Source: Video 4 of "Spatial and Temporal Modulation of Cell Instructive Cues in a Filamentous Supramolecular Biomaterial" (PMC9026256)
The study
The authors make a synthetic hydrogel of squaramide-based filaments carrying 1,2-dithiolane groups, which UV light is used to cross-link, and study how cells behave on and inside it. The gel here (SQ/10SQ-DT/10SQ-RGD, 4.0 mM) also carries an RGD peptide for integrin binding and cannot be degraded by proteolysis.

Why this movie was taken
It is the second part of an experiment in which the gel is exposed to UV partway through a 3-day 3D culture. Hs578T human breast cancer cells expressing mCherry-LifeAct (labels F-actin; presumably the magenta signal, the only colour) were embedded in the gel and cultured for 48 h without UV. The gel was then exposed to UV for 5 min (375 nm, about 10 mW/cm²) and filmed by confocal time-lapse from 48 to 72 h of culture. Single panel. The frame interval and scale bar length are not given; no clock is visible in the frames supplied. A "Stop video recording" label at the top edge is a screen-capture artefact.

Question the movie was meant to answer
What do the shape, protrusions and movement of cells already established in the gel look like over the day after UV exposure?

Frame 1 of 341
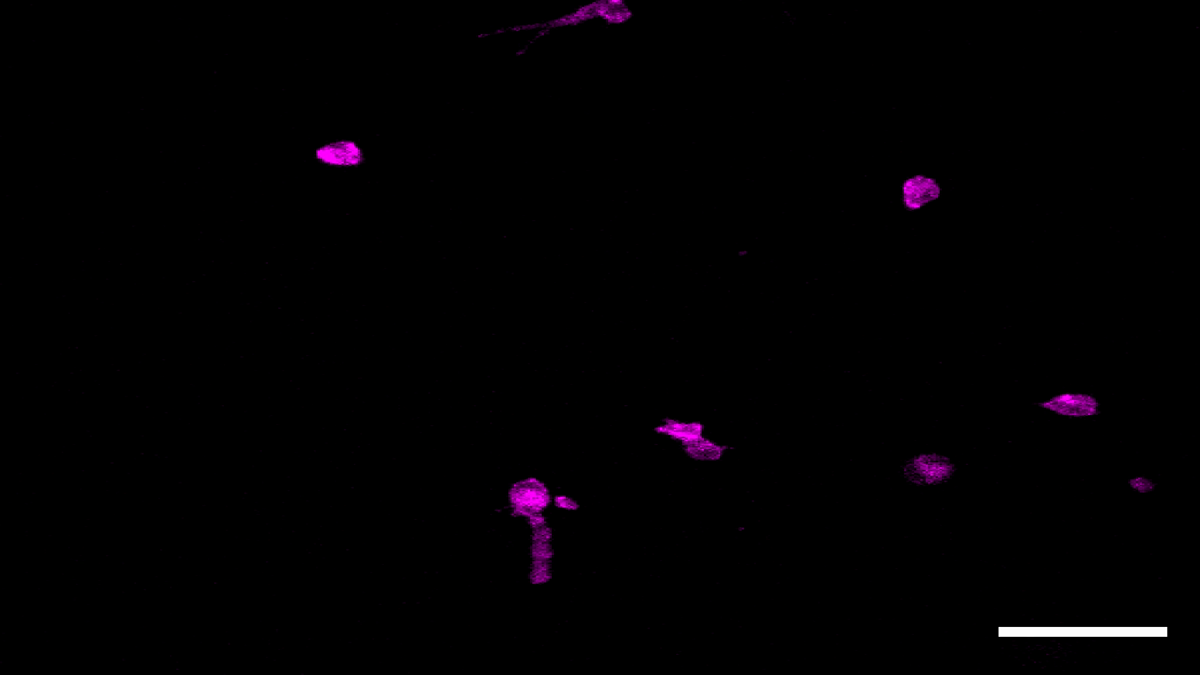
Hs578T cells, a mesenchymal-like breast cancer line, sit embedded in a synthetic filament network that they can grip but not digest. Their integrins bind the RGD peptides, and actin polymerisation and actomyosin contraction then push and pull on the filaments. Because proteolysis cannot open a path, a cell can spread or move only by squeezing through gaps or by displacing filaments held together by reversible, non-covalent contacts. UV links the dithiolanes into covalent disulfide bridges, which should stiffen the network and make it harder to rearrange. The experiment asks whether cells that had 48 h in the uncross-linked gel keep their shape, protrusions and motility afterwards.

The LifeAct signal shows sparse cells in mixed states. Several are rounded or short and tapered, while one extends long, thin, forked processes. The authors' recording of this same field at 24–48 h, before UV, identifies the harder shapes. The round body and the thick, blunt-ended column are two cells: the elongated one grew that column over hours, and the round one then moved onto its rear. The small actin-rich piece beside them is the far end of a process the round cell sent out, whose link had faded from view. The two-lobed object arrived as one compact cell, so it is probably a single constricted cell. One frame cannot show which protrusions are active, or what UV changed.

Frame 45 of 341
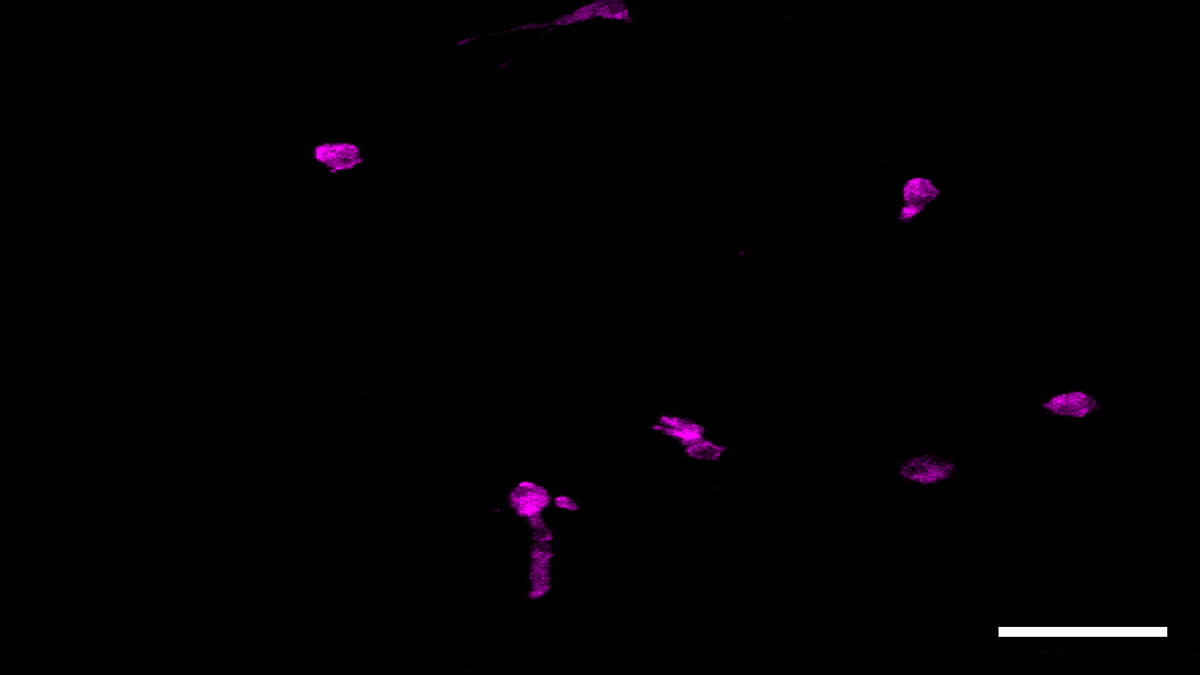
Cross-linking has not frozen the cells' actin machinery: they keep building and reshaping protrusions while their bodies stay almost in place. The film holds one still image for its first 29 frames, so all of this happens within roughly the first hour of real change. The rounded cell among the right-hand group pushes its small actin-rich bump out into a distinct lobe behind a narrow neck. Cortical pressure forcing cytoplasm through a gap, or actin polymerisation at the lobe's front, could produce this shape; the strong LifeAct signal there argues against a freshly formed, actin-poor bleb.

The forked cell advances both process tips. The elongated cell lengthens its far end modestly, while the round cell at its rear gathers F-actin in a cap on the side facing away from it. The active lobe of the two-lobed cell lengthens its finger-like projections, and the tapered cell slightly shortens its pointed end. Such probing without net travel fits a matrix that gives locally but still confines the cell body, though this movie alone cannot assign that to UV. The faint small cell that disappears has probably left the optical section.

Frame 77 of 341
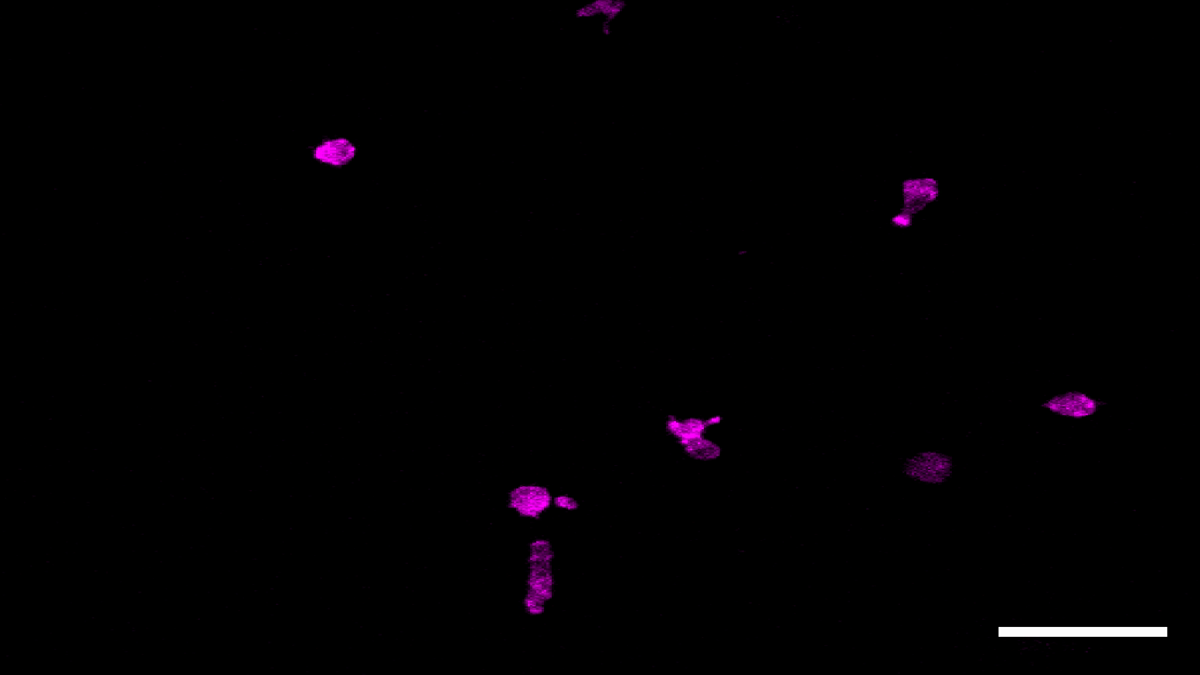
The elongated cell parts from the round cell and moves as a self-propelled unit. The neck between them disappears early in the interval, then its near end withdraws while its far tip advances, so the whole actin-rich column shifts away with little change in length. Once apart, the two profiles carry comparable total LifeAct signal, as expected of two whole cells rather than a cell and its process. The elongated cell is probably drawing its rear along a confined track that its own front opened. The round body stays put, loses its F-actin cap and pulls in a thin side filament.

Elsewhere, cells redirect protrusions without travelling. The active lobe of the two-lobed cell shortens its fingers on one side as a new one grows opposite; the smoother, dimmer lobe only loses a small point, and probably holds the nucleus and bulk of the cell. The rounded cell's lobe narrows into a stalk, and F-actin reconcentrates at its tip, probably at a gripping or polymerising site. The forked cell's long processes fade and a short one appears at a new angle, through retraction or movement out of plane.

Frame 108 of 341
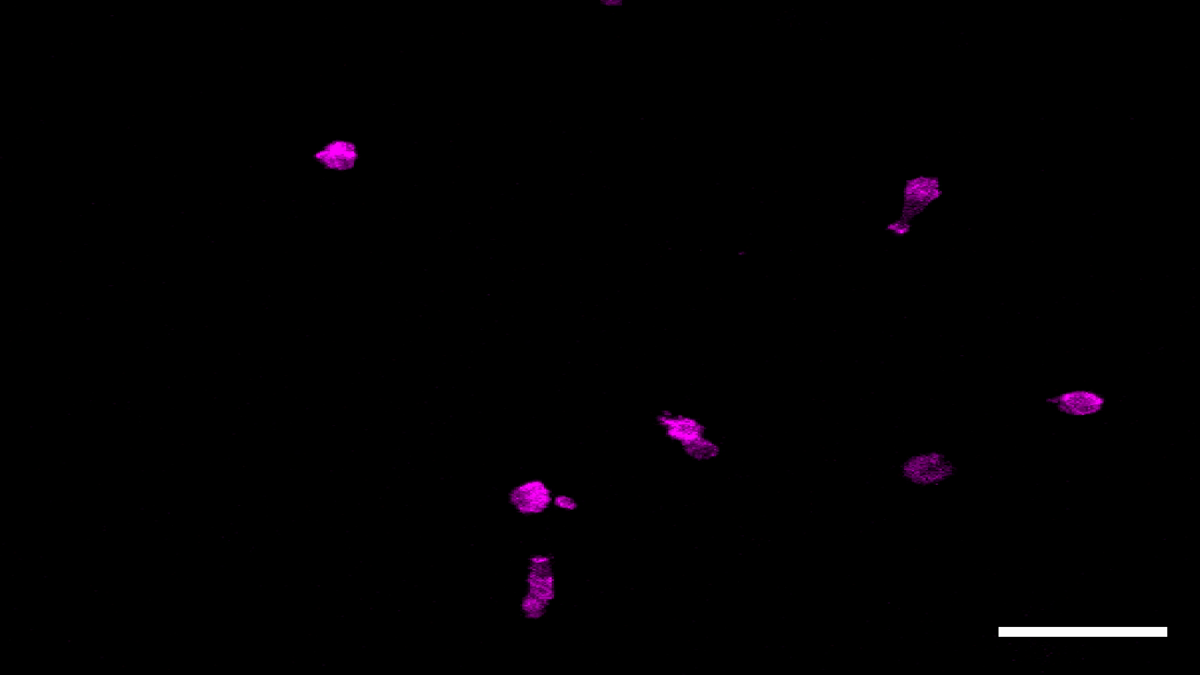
The elongated cell now pulls in its rear faster than it pushes its front. Its near end keeps withdrawing from the round body while the far tip barely advances, so the cell shortens, and late in the interval F-actin gathers in a band across the retreating end. Rear actomyosin contraction, dragging the cell body toward a hindered front, would fit, though LifeAct does not report myosin and tilting out of plane could also shorten the profile.

The active lobe of the two-lobed cell repolarises: its lone finger thins and is lost, and a ragged, actin-rich protrusion grows on the opposite side, away from the still quiet dim lobe. The stalked cell stretches a little further, its tip flattening with small side projections as if anchored, while its body stays put. The forked cell withdraws almost entirely beyond the field edge, suggesting some cells can still travel, unless it sank out of focus. Probing thus continues, with displacement small and uneven between cells.

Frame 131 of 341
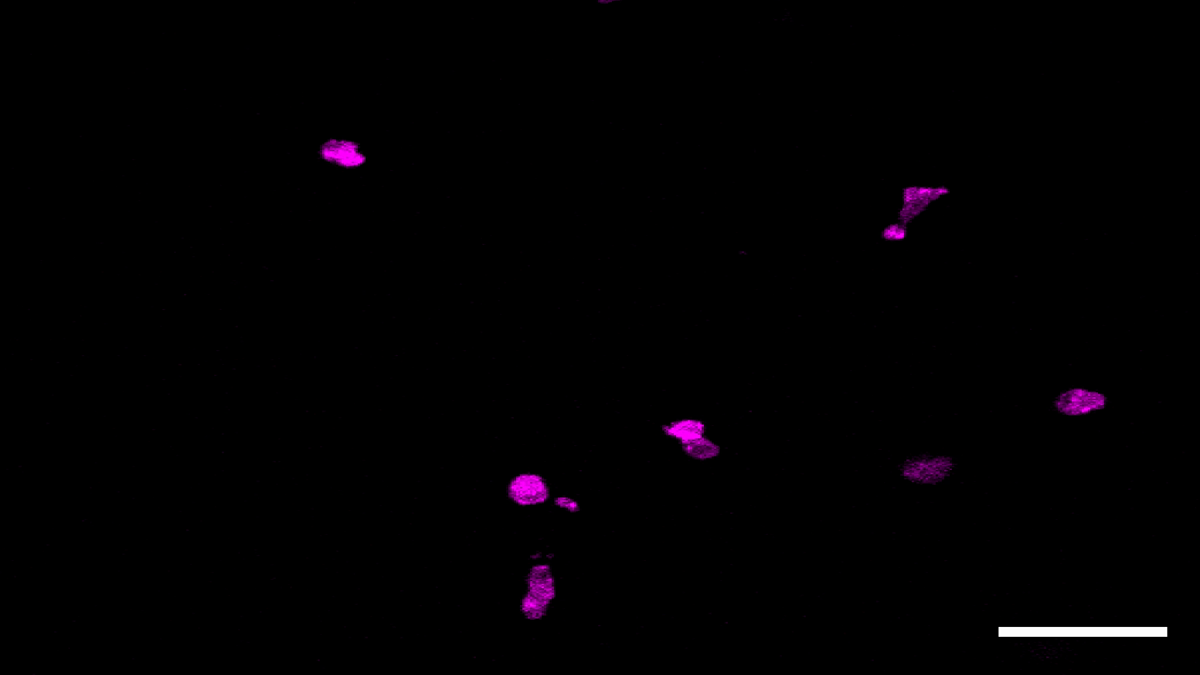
The elongated cell's rear comes away but leaves material behind. The actin band at its trailing end thins and splits into two small LifeAct spots that stay put, while the body withdraws from them and the far tip barely moves. This supports my earlier idea of rear contraction against a hindered front. The spots are probably adhesion remnants or ends of retraction fibres still gripping RGD filaments, although links outside the optical section could remain.

The nearby round cell smooths its outline and, late, shifts slightly away from the small actin-rich piece, which does not follow, so any link between them is loose or absent. The active lobe of the two-lobed cell resorbs its ragged protrusion into a compact, F-actin-rich mass, raises one brief finger, then starts a short point. The stalked cell grows fingers from its body, opposite the tip, then loses them and pulls its body into an angular wedge, as if under tension between several grips. The solitary cell on the far side of the round cell from the stalked cell loses its point and becomes two-lobed. Remodelling still outpaces travel.

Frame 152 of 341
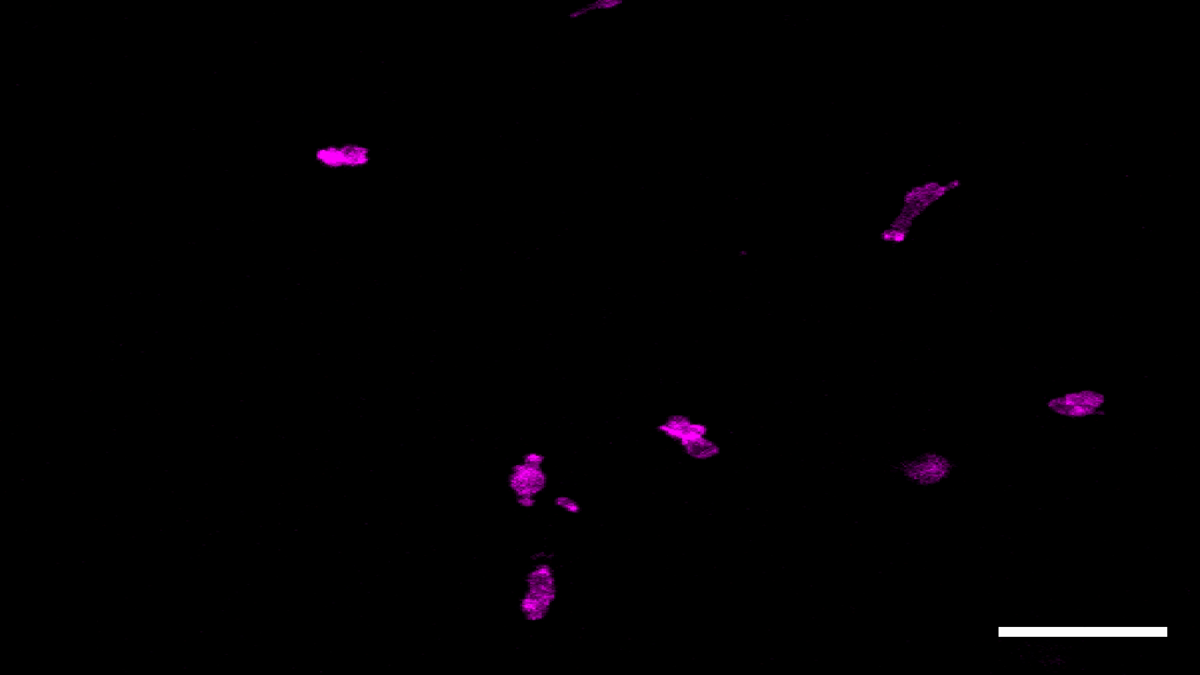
The round cell breaks its symmetry and polarises along one axis. It first bulges on the side facing away from the elongated cell, and the bulge grows into a necked lobe capped with F-actin. Only late does a smaller lobe emerge at the opposite pole. The central body narrows and shifts slightly toward the first lobe, so contraction is probably squeezing cytoplasm through gaps in the filaments while actin assembles at the leading cap. If the frames evenly span the 24 h, the lobe lasts about an hour, far longer than a typical bleb. No furrow crosses the body, so this is not visibly division.

The stalked cell keeps its gripping tip in place and stretches into a spindle, sending a thin process out of the opposite end. The elongated cell barely moves, and its remnants fade to a faint arc. A thin process re-enters from the field edge where the forked cell left. If it is the same cell, its retreat was probably back-and-forth probing rather than sustained travel.

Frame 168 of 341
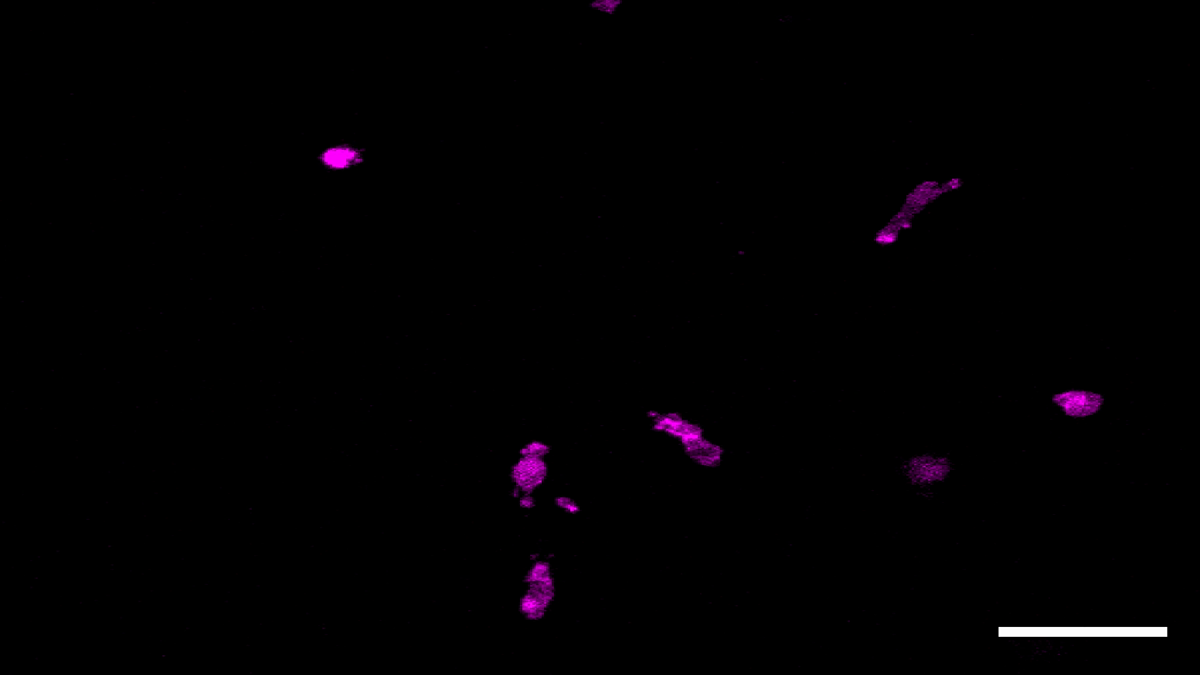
The round cell turns its polarity into a short step of travel. Its leading lobe broadens into a wide, flattened F-actin cap, and the body follows by roughly a quarter of its own diameter, while the rear lobe stays put and is left on a thin, frayed connection. The cap is probably taking hold of RGD filaments or spreading against an obstruction, so contraction draws the bulk forward past a rear that still grips or is caught in the network. The opposite lobe therefore now looks more like a lagging tail than a second front.

The active lobe of the two-lobed cell stretches into a ragged point directed away from the dim lobe, narrowing as it lengthens, while the dim lobe shifts slightly the other way. The cell as a whole is thus elongating around an unmoved waist, probably pulling between grips at both ends. The stalked cell thins further between its tips, and the solitary cell gathers its two lobes into one compact, F-actin-rich body. At the field edge, the thin process withdraws, reappears and withdraws again, supporting probing rather than sustained travel.

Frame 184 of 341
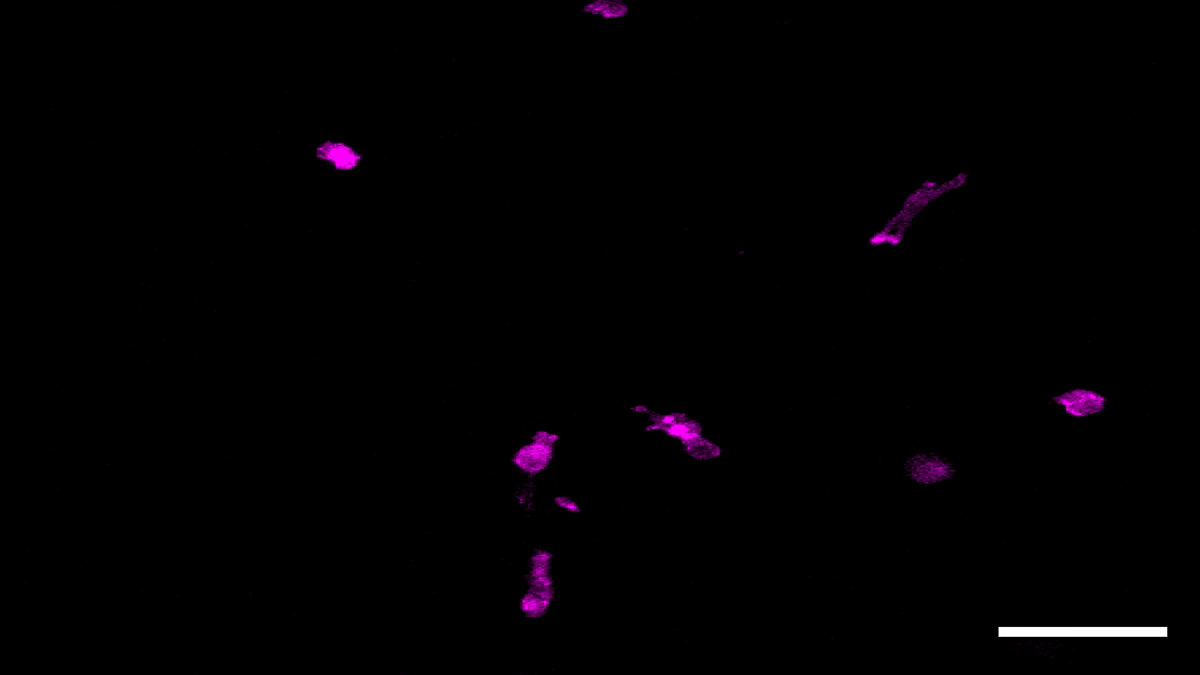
The round cell takes a second, larger step: its body moves by nearly half its diameter toward the leading lobe and partly catches it up, so the cap narrows to a small shoulder. The rear lobe stays in place but empties to faint specks on a thread. Contraction has probably drawn its contents into the body, leaving retraction fibres or membrane remnants gripping the filaments.

The elongated cell partly reverses. Its near end pushes out, pulls back and extends again, reaching where its remnants lay; that end is therefore not a fixed rear, and old attachments may guide regrowth.

The two-lobed cell pushes its active end further out as a thin process ending in a small bulb, while F-actin condenses behind it. Its dim lobe stays where it was, so this is a reach without travel. The stalked cell's anchored tip splits into two actin-rich feet, and the solitary cell pushes out a lobe again. A cell re-enters at the field edge, probably the forked one returning.

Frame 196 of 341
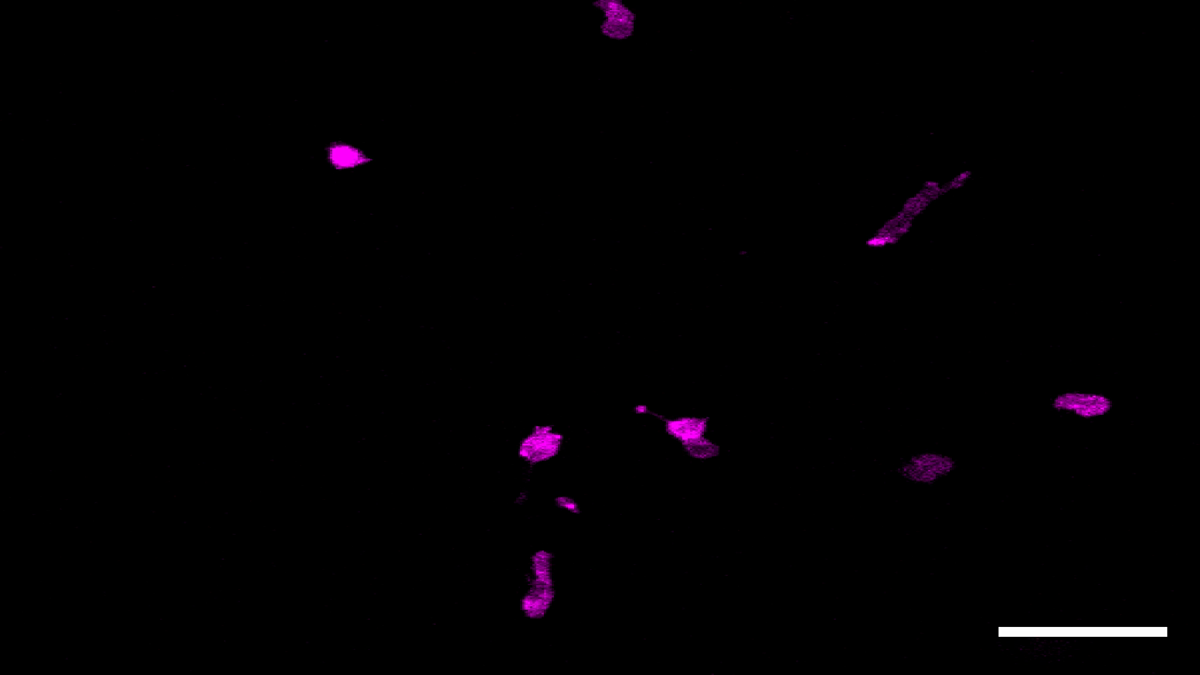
The round cell completes its second step and then pauses. Early in the interval its body moves into the remaining shoulder and absorbs it, becoming broad and angular with small F-actin-rich corners, probably new grips on the filaments. The rear thread thins and its specks fade but stay put, supporting retraction fibres or remnants over a second front.

The two-lobed cell reverses its reach: it loses its ragged fingers early, then its active lobe draws back toward the dim one. The bulb holds its position and condenses while the thread to it becomes longer and barer. The process that had advanced has therefore become a tether, with the tip probably anchored as contraction pulls the cytoplasm out from behind it.

The solitary cell rounds up, loses its outer lobe and points inward late. The stalked cell's two feet resolve into one. The re-entering cell steadily brings a rounded body into the field, so some cells still translocate after UV.

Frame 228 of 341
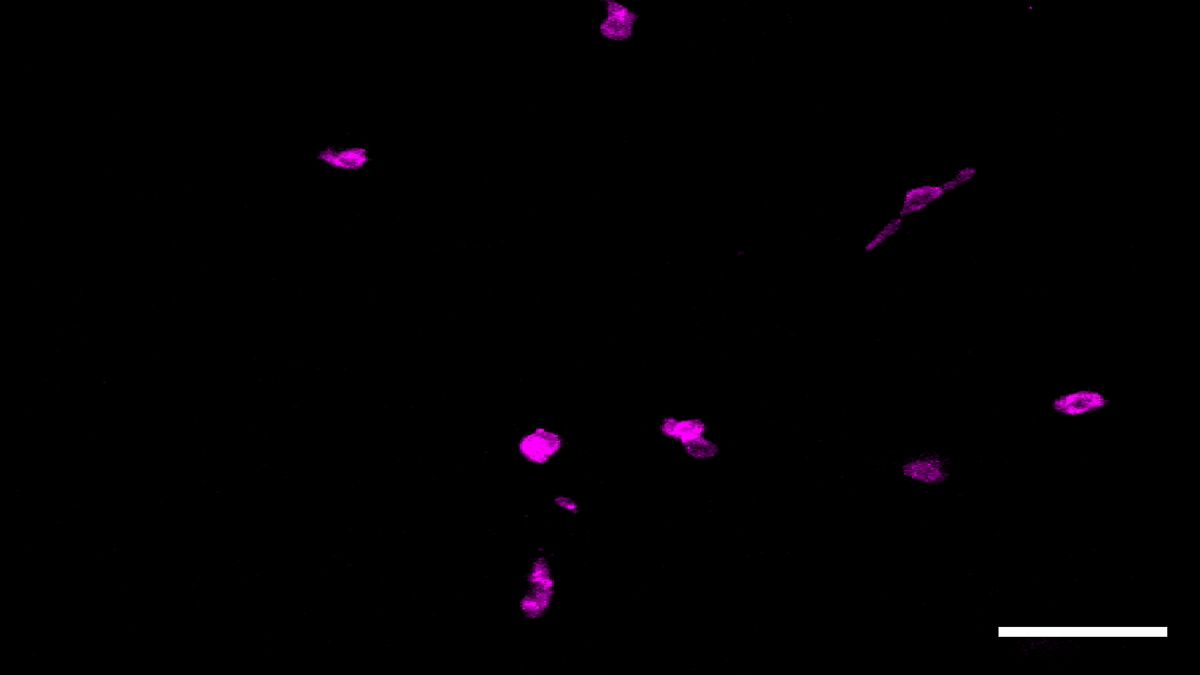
The round cell gives up its directional step and rounds up in place. Its rear thread is lost early, its angular corners smooth out, and strong LifeAct signal fills a compact body that raises only brief tufts and one short finger. With its rear grips gone or fallen below detection, cortical contraction is probably no longer opposed; preparation for division is possible, but nothing here shows it.

The stalked cell keeps both ends anchored but, only at the end of the interval, gathers its middle into a swelling between two thin processes, while its bright foot disperses. Cytoplasm, and perhaps the nucleus, has probably shifted within a tensed spindle.

In the two-lobed cell, the bulb fades, then moves toward the active lobe and vanishes, consistent with a retraction fibre letting go. The elongated cell's near end retracts and re-extends more than once without net travel. The solitary cell shuttles its mass between two lobes, then flattens with a ragged outward protrusion. The re-entering cell stalls, so its translocation was brief.

